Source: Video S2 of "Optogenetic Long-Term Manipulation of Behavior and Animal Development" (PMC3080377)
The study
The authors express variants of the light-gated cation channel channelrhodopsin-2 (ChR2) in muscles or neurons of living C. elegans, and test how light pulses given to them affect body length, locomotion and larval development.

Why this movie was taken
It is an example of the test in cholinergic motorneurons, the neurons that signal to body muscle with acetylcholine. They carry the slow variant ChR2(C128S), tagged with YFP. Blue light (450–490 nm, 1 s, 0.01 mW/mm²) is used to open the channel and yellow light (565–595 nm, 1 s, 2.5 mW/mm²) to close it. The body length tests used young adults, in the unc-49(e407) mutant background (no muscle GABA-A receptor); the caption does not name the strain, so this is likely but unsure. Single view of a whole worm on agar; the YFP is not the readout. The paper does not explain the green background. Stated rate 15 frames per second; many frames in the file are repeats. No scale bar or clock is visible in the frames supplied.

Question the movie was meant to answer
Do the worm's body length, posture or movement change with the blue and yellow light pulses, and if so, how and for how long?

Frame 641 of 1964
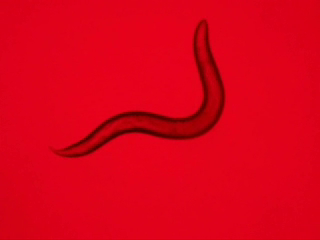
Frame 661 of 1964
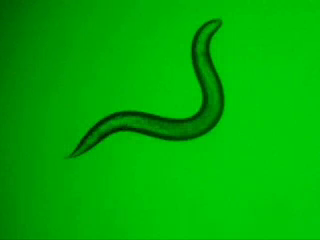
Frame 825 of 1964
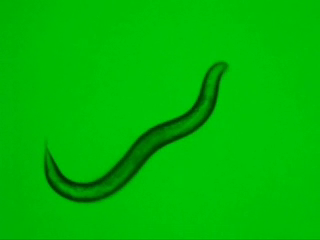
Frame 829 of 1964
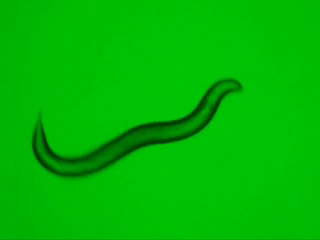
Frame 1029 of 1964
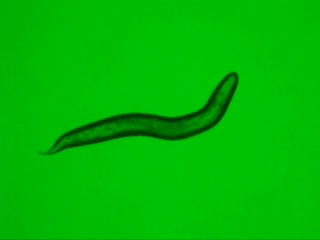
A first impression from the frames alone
Bends re-form in place along the whole body before any wave travels from the head. Seen: within about 1 s of release the almost straight body gains deep alternating bends, with all regions starting to change together and little tailward travel at first (561 to 617, 1121 to 1173, 1681 to 1737). In the second hold the shallow residual bends have the same sign and approximate place as the deep bends that follow. Inference: a purely head-driven wave passed backward should rebuild the rear last, so local motor circuits or stretch feedback along the cord may amplify leftover curvature, or stored unequal muscle tension may be revealed as the muscles relax.

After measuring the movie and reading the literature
Released worm bends everywhere at once
In three of three releases of one worm from a light-forced cramp, neck, midbody and tail all bent within about a second with no consistent head-to-tail order, before the slow crawling wave resumed; what drives this was not tested.

During the light-forced cramp this worm is short and nearly still, with one clear bend in its front half. When yellow light closes the channel it lengthens by about 20% and regains an alternating, crawling-like shape. The deciding tests of cause, calcium imaging and holding the worm straight, cannot be run on this file, so what follows is about movement only.

In 3 of 3 releases, all in one worm, the head, anterior, posterior and tail bends reached half their change 0.3-0.9 s after the label, without consistent head-to-tail order; in one release the rear led. Ordinary waves need 44 frames (1.5 s) to go from 25% to 60% of the body before light, and 128-149 frames after releases 2 and 3. The frames show the same by eye. Two results cut the other way. Release 3 has a slight head-first start. And crawling windows scored the same way have a median spread of 14.4 frames: releases 1 and 3 (7.1 and 4.7) are tighter than most, release 2 (14.1) is not.

The first reading also needs correcting. Only the anterior bend is an enlarged leftover; the tail flips sign in all three releases, and most rear points flip in two. The midbody node stays put, but the rear node moves tailward early, clearly in two of three.

I still favour local renewal of alternating muscle drive along the cord, at about even odds. That is inference. A fast shared command would look alike. Mechanics is a serious rival: curvature runs ahead of length as buckling could produce, and unequal relaxation could enlarge the anterior bend. The muscle movie S1 bends its rear with only 6-8% lengthening, which weakens buckling, but its neurons were not clamped, and only 1 of its 3 releases could be scored in all bands. Pre-light posture does not predict the posture after release.

Both source figures of this experiment plot only body length, and the passages read do not discuss how bends return. The nearest paper opened, Fouad 2018, already shows cord regions bending without the head, including in unc-49(e407). What is left is a small new case: first bends that appear nearly together after whole-cord cholinergic release. Two relevant papers could not be opened.

The least ordinary reading is that the cramp resets the bending pattern: the three post-release shapes match at r 0.69-0.91, which random crawling postures do in 3% of draws. Three trials in one worm make that a lead only.

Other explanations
(1) Mechanical, about 32%: unequal muscle relaxation, or buckling as the body lengthens about 20% against agar friction. FOR: half the curvature change comes at 14-16 frames, when only about 20% of lengthening is done (50% of length at 22-24), as square-root growth in buckling could give; the anterior residual bend grows in place in 3 of 3. AGAINST: tail sign flips in 3 of 3; in S1 lengthening of only 6-8% goes with rear curvature rms 5.1 and 4.4 (S2: 3.4-3.9), and in its first release the rear chord falls 93 to 88 px while arc rises 95 to 101. S1 neurons were not depolarised, so this is indirect. In S2 release 2 the head-tail distance falls 203 to 169 px while length rises 218 to 253, but mostly through the head swing; the rear chord in S2 rises in all three, so buckling is not excluded.
(2) A fast shared command (premotor interneurons or electrical coupling recruiting the cord together), about 15%: fits simultaneity; not separable here.
(3) Stored pre-light wave phase, about 3%: pre-light versus post-release r = 0.24, 0.08, -0.14.
(4) Artefact (splice, repeats, label, midline), about 2%: continuous frames through each release, bends plain by eye, threshold-robust.

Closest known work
Nearest opened: PMC5780042 (Fouad 2018, passages). Same: cord regions outside the head can make forward bends independently, including in unc-49(e407). Different: regional paralysis or lesions and sustained rhythms; the passages read contain no release from whole-body cholinergic contraction. Left as new: only the near-simultaneous first bends after such a release, in one worm. Others, passages opened: PMC5780044 (Gao 2018), A motor neurons as local oscillators for backward bends; PMC7986531 (Deng 2021), unc-49 worms shrink after touch and hold a posture, with kymographs, order of bend return not described in passages read (figures not viewed); PMC8560089 (Ji 2021), after brief head muscle inhibition the head continues or switches its bend; PMC6736843, RIS stop freezes posture; PMC6173582, AS neuron stimulation contracts the body, with kymographs. Wen 2012 (PMC3508473) and Boyle 2012 (PMC3296079) were not in the collection; Wen is known here only through Fouad 2018's citation.

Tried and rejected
SVD single-mode fraction (standing versus travelling): releases 0.90-0.97, ordinary crawling median about 0.96; no power. Best-shift: releases 2-5% of body length per 20 frames versus 16.5% before light but 4% in slow crawling after releases 2 and 3, so low travel alone is not special. Half-rise spread null: releases 7.1, 14.1, 4.7 versus crawling median 14.4; weak power, 2 of 3 tight. Onset by body point is inflated at curvature nodes, so bend-centre bands were used (a check crashed and was redone). Stored pre-light phase not supported. 'Same-sign residual' rule rejected for the rear. S1 as a clean repeat rejected: 1 of 3 measurable.

